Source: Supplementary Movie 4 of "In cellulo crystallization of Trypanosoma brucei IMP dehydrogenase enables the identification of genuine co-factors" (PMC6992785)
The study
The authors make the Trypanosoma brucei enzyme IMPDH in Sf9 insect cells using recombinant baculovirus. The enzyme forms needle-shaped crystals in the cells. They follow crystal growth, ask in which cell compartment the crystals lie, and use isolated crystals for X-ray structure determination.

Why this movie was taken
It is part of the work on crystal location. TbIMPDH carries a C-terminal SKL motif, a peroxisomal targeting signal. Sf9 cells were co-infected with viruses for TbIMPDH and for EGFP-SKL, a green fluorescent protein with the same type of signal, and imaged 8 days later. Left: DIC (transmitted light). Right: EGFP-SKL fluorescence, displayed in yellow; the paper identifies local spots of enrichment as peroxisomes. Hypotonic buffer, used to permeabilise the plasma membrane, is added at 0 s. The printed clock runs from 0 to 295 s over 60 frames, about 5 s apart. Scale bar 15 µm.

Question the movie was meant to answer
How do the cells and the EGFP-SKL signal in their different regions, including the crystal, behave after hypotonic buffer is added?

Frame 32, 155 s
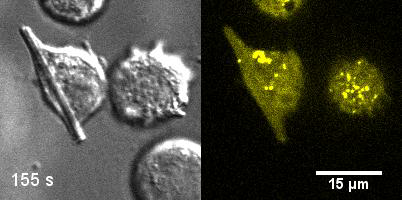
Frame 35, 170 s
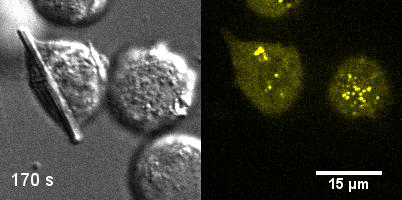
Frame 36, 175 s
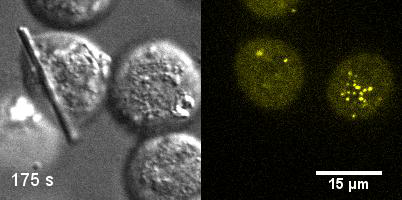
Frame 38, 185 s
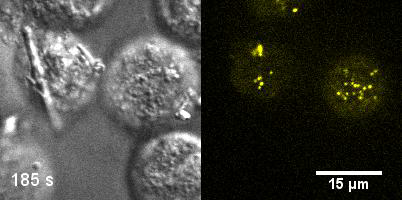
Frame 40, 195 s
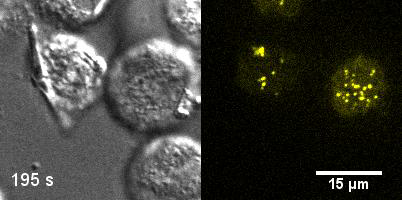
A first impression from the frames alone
The crystal breaks as its cell rounds and its plasma membrane opens. Seen: the needle is straight through tenting, pivoting and early swelling, and is still straight at 175 s with both ends beyond the rounded body. Frame 37 (180 s, in my earlier notes) shows a kink with splinters, as diffuse EGFP-SKL is being lost; the halves lie at an angle afterwards. Inference: membrane or cortex sheathing the tips may load a slender crystal end to end until it buckles, so the break could report force from the cell surface. Alternatives are cracking as the solution around the crystal changes, or failure at an existing flaw. The order of break and membrane opening is not resolved at 5 s per frame.

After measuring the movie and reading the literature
Crystal needle snaps as its swollen cell bursts
In one cell flooded with dilute buffer, a protein crystal longer than the cell snapped near its middle within one 5-second step, just as the cell became round and began to lose its contents; what broke it was not tested.

The cause of this break cannot be settled here: no bare needle is seen in the hypotonic buffer, no membrane dye was used, needle strength was not measured, and the treatment appears in one movie with one long needle.

The break itself is real. Crystals of this enzyme outgrow the insect cell, which is stretched over the needle like a tent. An edge trace is nearly straight at 170 and 175 s (about 1 deg), bent by 11 deg at 180 s, and near 20 deg from 195 s to the end. A gap and splinter appear together near the middle and persist. Defocus cannot explain this, though it spoils the apparent shortening from 28 to 21-24 um.

Meanwhile the cell's EGFP section rounds (solidity 0.84 at 160 s, 0.98 at 175 s), its left edge moves beyond the needle, and a rounded outline is still present in the first broken frame. Its section area does not grow, while that of the unlysed neighbour does. Both dim equally up to 175 s; the needle cell's further loss starts in the same 5 s step as the break. Which came first is not resolved.

I lean, at about even odds, to bending by the cell surface at a weak place. The ends lie toward the cell body and the splinter is on the convex face, and the same crystals snap within one frame in 2 of 3 other movies. Three results go against it. The tips had lost EGFP by 175 s, so membrane tight over them is not shown. In neither of the other two breaks did rounding come first; in other2 the cell rounds after the crystal folds, and in other3 it stays tented. And an estimate with assumed stiffness puts end-to-end buckling of an intact needle well above near-lytic tension. Cracking by the new solution is disfavoured by survival in RIPA and PBS, but that is not the hypotonic buffer. Debris lies against the cell at the time.

The source paper already reports breakage, with membrane tension and degradation as causes (movie descriptions), and Fig. 3d shows this broken needle without comment. That figure's zero falls about 155 s into the movie, so the two clocks disagree. Searches found no report of a crystal broken by osmotic rounding, which is weak evidence of absence. What remains is one new instance of a known event, and a caution, from one cell, that hypotonic lysis may fragment long crystals.

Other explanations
1. Failure mainly at an existing flaw or degraded region, any small load being enough: 8 days p.i., and the source reports a break at a degraded region. No notch is visible at the site before 175 s, but resolution is poor. About 20%.
2. Cracking by the changed solution: the break shares its 5 s step with clear EGFP loss. Against: the paper lyses cells in RIPA, washes crystals and stores them in PBS and finds them stable outside cells; the remnant does not vanish over the next 115 s. The hypotonic buffer was not found and no bare needle is seen in it. About 15%.
3. Flow, debris or contact: objects drift past, and one touches or lies close to the lower left of the cell at 175-180 s. About 13%.
4. Defocus or DIC artefact: focus does change at 175-185 s, but the angle and splinter persist in later frames. About 2%.

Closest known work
Nearest, opened: PMC6992785, the source. Same: same crystals snap in living cells, membrane tension and degradation already proposed. Left as new: that in one cell a needle broke during hypotonic rounding and loss of contents. PMC10894269 (opened by keyword): in-cell crystals; one passage on membrane disruption, none on crystals breaking among the terms searched. PMC11961387 and PMC8256716, opened by keyword: no match. Not opened, search openings only: PMC11530518, microtubules break under repeated buckling, a filament on a substrate; PMC11900186, hypotonic medium used to raise membrane tension in retraction fibres, no crystal; PMC5050519, lysozyme crystals crack on cross-linking, a chemical cause. Searches in checks did not find an earlier live-imaging paper on in-cell crystallization.

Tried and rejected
Kink trace on early frames: false 4-9 deg of opposite sign; only the change at 180 s is used. EGFP loss as a leak clock before 180 s: the neighbour dims equally, but it also enlarges in section while the needle cell does not, so neither leak nor dilution is proved. Half-maximum segmentation after 180 s picks only peroxisomes; fixed thresholds merge with neighbour glow, so only the left edge is used. Shortening of the needle to the cell's diameter: limited by defocus, not claimed. Second short rod at upper right as unbroken control: may be a membrane fold, not used. Medium glow as leak signal: disturbed by drifting cells. A mistyped paper identifier in my first version has been removed.

